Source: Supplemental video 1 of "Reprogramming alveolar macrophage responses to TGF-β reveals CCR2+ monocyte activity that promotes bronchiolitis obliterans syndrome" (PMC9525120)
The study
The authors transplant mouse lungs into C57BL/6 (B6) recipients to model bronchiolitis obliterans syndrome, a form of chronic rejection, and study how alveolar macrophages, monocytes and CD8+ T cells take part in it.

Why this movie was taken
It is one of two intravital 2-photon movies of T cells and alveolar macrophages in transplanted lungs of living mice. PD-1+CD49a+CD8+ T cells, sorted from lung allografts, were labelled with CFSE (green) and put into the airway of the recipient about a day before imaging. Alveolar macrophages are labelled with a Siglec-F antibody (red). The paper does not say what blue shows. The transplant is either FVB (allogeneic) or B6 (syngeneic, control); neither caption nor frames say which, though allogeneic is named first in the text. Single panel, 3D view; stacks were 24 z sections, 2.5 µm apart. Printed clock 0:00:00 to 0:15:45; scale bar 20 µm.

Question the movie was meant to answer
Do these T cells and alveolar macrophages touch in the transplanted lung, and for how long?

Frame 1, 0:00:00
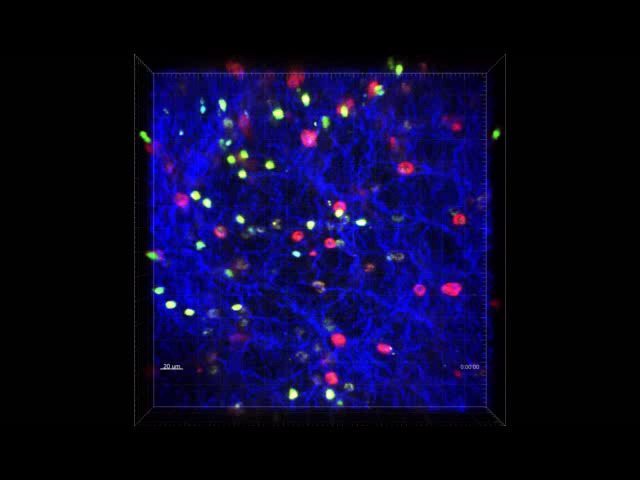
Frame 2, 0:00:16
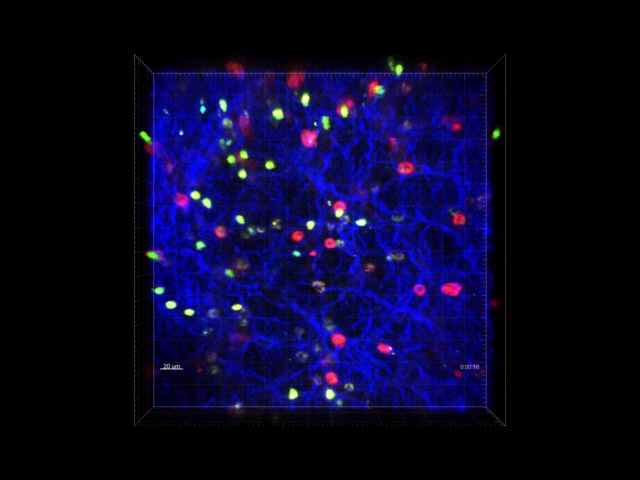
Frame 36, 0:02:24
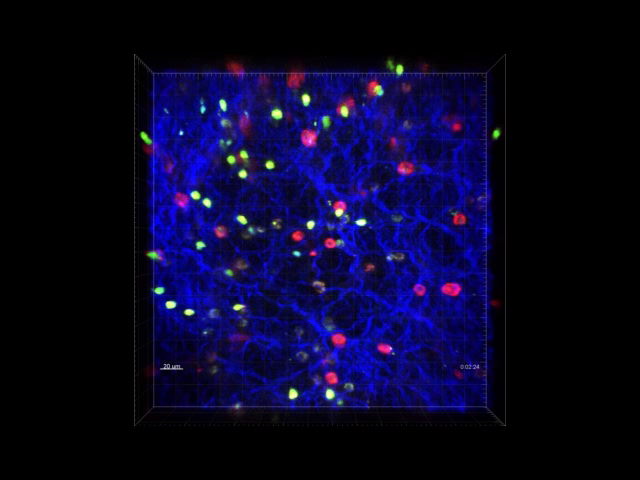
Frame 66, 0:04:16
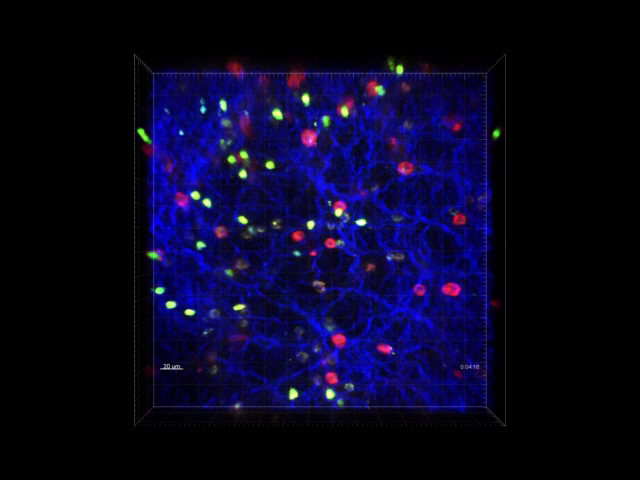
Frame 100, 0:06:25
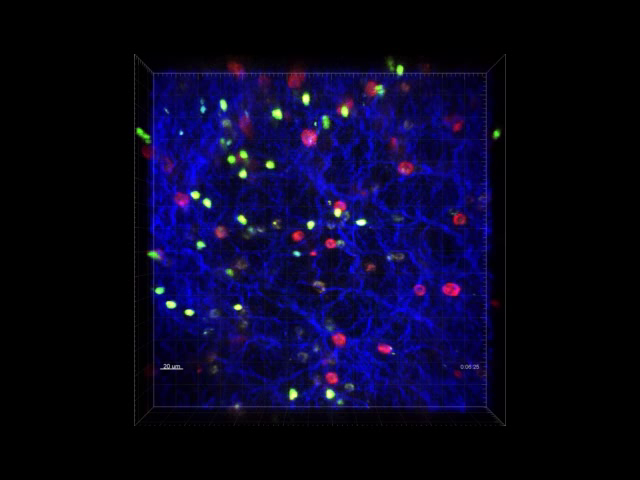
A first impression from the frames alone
T cells are equally still with or without a labelled macrophage partner. Seen: most CFSE-labelled T cells, including many with no Siglec-F-positive cell nearby, keep their positions for the whole movie, just as the paired central cell does. Known: antigen recognition can slow T cells, but so can adhesion, confinement or poor health. Inference: a long apposition here need not mean a macrophage holds the T cell. Two cells that are each immobile for other reasons give the same apparent contact time, which bears directly on the movie's question.

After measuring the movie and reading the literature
T cells sit still, with or without macrophages
In one transplanted mouse lung, 25 of 29 tracked killer T cells moved less than 2 micrometres in 16 minutes, including 22 of the 25 with no labelled macrophage beside them, so a long contact here does not by itself show that a macrophage holds the T cell.

What cannot be settled comes first. Why these T cells are still is untested: the movie has no viability dye, no blockade and no raw depth data, and only 4 to 8 of 29 cells lie near a labelled macrophage, so "equally still" is not proven.

What is seen: memory-like CD8 T cells put into the airway of a transplanted lung hardly move, and most need no labelled macrophage beside them for that. Of 29 cells followed through about 60 time points, 25 moved less than 2 µm in 16 minutes; so did 22 of the 25 without a neighbour and 3 of the 4 with one. Four macrophage thresholds give the same answer. The median, 0.77 µm, matches passive debris. Drift is negligible, and three cells moving 6-8 µm show that the method detects movement.

The macrophages are still too. Shifting their pattern at random over the T cells still gives 2.4-4.5 whole-movie contacts, against 4-7 observed (P 0.16-0.40), and about two thirds of chance contacts last nearly the whole movie. Immobile neighbours therefore suffice to give long contact times. Against this reading, the observed number exceeds the chance mean every time, and with three of four masks the real contacts last somewhat longer than chance ones. Some pairs may be true synapses.

Figure 8E shows this field and names it FVB, hence allogeneic. Of its three arrowed long-lasting contacts, two persist and one comes apart with a dark gap from about nine minutes.

The second movie, inferred to be syngeneic, also has many still cells but more movement. Tracked again at the same pixel size and settings, 17 of 31 cells moved clearly less than 2 µm, median 1.9 µm, against 22 of 25 and 0.60 µm for partnerless cells here (P=0.0006); at cut-offs of 3 or 4 µm the movies do not differ. With one field each this is only a lead towards graft-wide arrest.

The paper plots contact times and reads longer ones as donor-antigen recognition; I found no T-cell speed, partnerless comparison or chance control in its text, Figure 8 or the supplement text. Its pooled allogeneic-syngeneic difference, from 4 lungs each, is not contradicted by one field. The nearest paper in logic, PMC12336041, finds skin memory T cells beside macrophages that they do not require; sessile lung memory B cells are also known. What is new is this case: a caution on contact time in this graft.

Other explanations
1) AM holds the T cell through donor antigen (authors' reading). Predicts partnered cells stiller; not seen (3/4 vs 22/25). Not excluded for individual pairs. As main cause of the field's stillness: 0.1.
2) Graft-wide arrest on other donor cells (epithelium, unlabelled APCs). For: partnerless cells stiller than in Video 2 by median and at <2 µm. Against: no difference at <3 or <4 µm; one field each. 0.25; untested.
3) Generic sessile TRM behaviour by adhesion or confinement. For: many still cells in both movies (17/31 in Video 2). 0.4; untested.
4) Poor health after sorting, CFSE and airway delivery, or imaging stress. For: mostly round cells near the passive floor. Against: some cells move or change shape. 0.25; untested.
5) Artefact (frozen or repeated render): rejected; clock runs, no drift, 3 movers found.
6) Unlabelled or Siglec-F-low monocyte-derived AMs as hidden partners: lower masks raise near cells from 4 to 8 of 29 without change; truly unlabelled cells not excluded, and this overlaps rival 2.

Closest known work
Nearest in logic, PMC12336041 (opened in part): CD4 skin TRM stay beside Folr2hi macrophages, but those macrophages were not required, and it cites TRM as sessile in ear skin. Differs: skin, CD4, fixed sections and depletion.
PMC9525120 (source, opened): same cells, contact times only.
PMC9044924 (opened in part): resting lung memory B cells show limited, confined motility; rechallenge mobilises them, needing alveolar macrophages. Differs: B cells.
PMC3606384 (opened in part): lung CD8 T cells in influenza move 8-10 µm/min; node contacts last longer with sessile DCs. Same: contact time depends on partner motility. Differs: motile T cells, DCs.
PMC7917134 (opened in part): TRM review; CD49a helps lung TRM translocation ex vivo, in vivo effect undetermined.
PMC4855688 (opened in part): allogeneic vs syngeneic T-DC contact times in vitro, 500 s threshold.
Left as new: only the measurement in this lung-graft movie that partnerless T cells are as still as the few partnered ones can be shown to be, and what that does to contact time. PMC5778106 and PMC6743022 were search hits only.

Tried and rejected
Frozen or spliced frames; drift. Coupled jitter as a sign of tethering: unpaired neighbours correlate as well as pairs, uninformative. First Video 2 scale bar was an axis line; corrected to 80 px = 50 µm, but that linking gate was ~27 µm. Redone like-for-like: a check failed on a software argument; a check ran but its pooled lines (110 tracks) are contaminated by axis ticks and are not used; cells were picked from its printed list and retested in a check, and the printed values are rounded to 0.1 µm. An earlier statement that no tracked T cell in Video 2 is near a macrophage held only for bright cells: one dim cell lies on one and moves 6.2 µm.

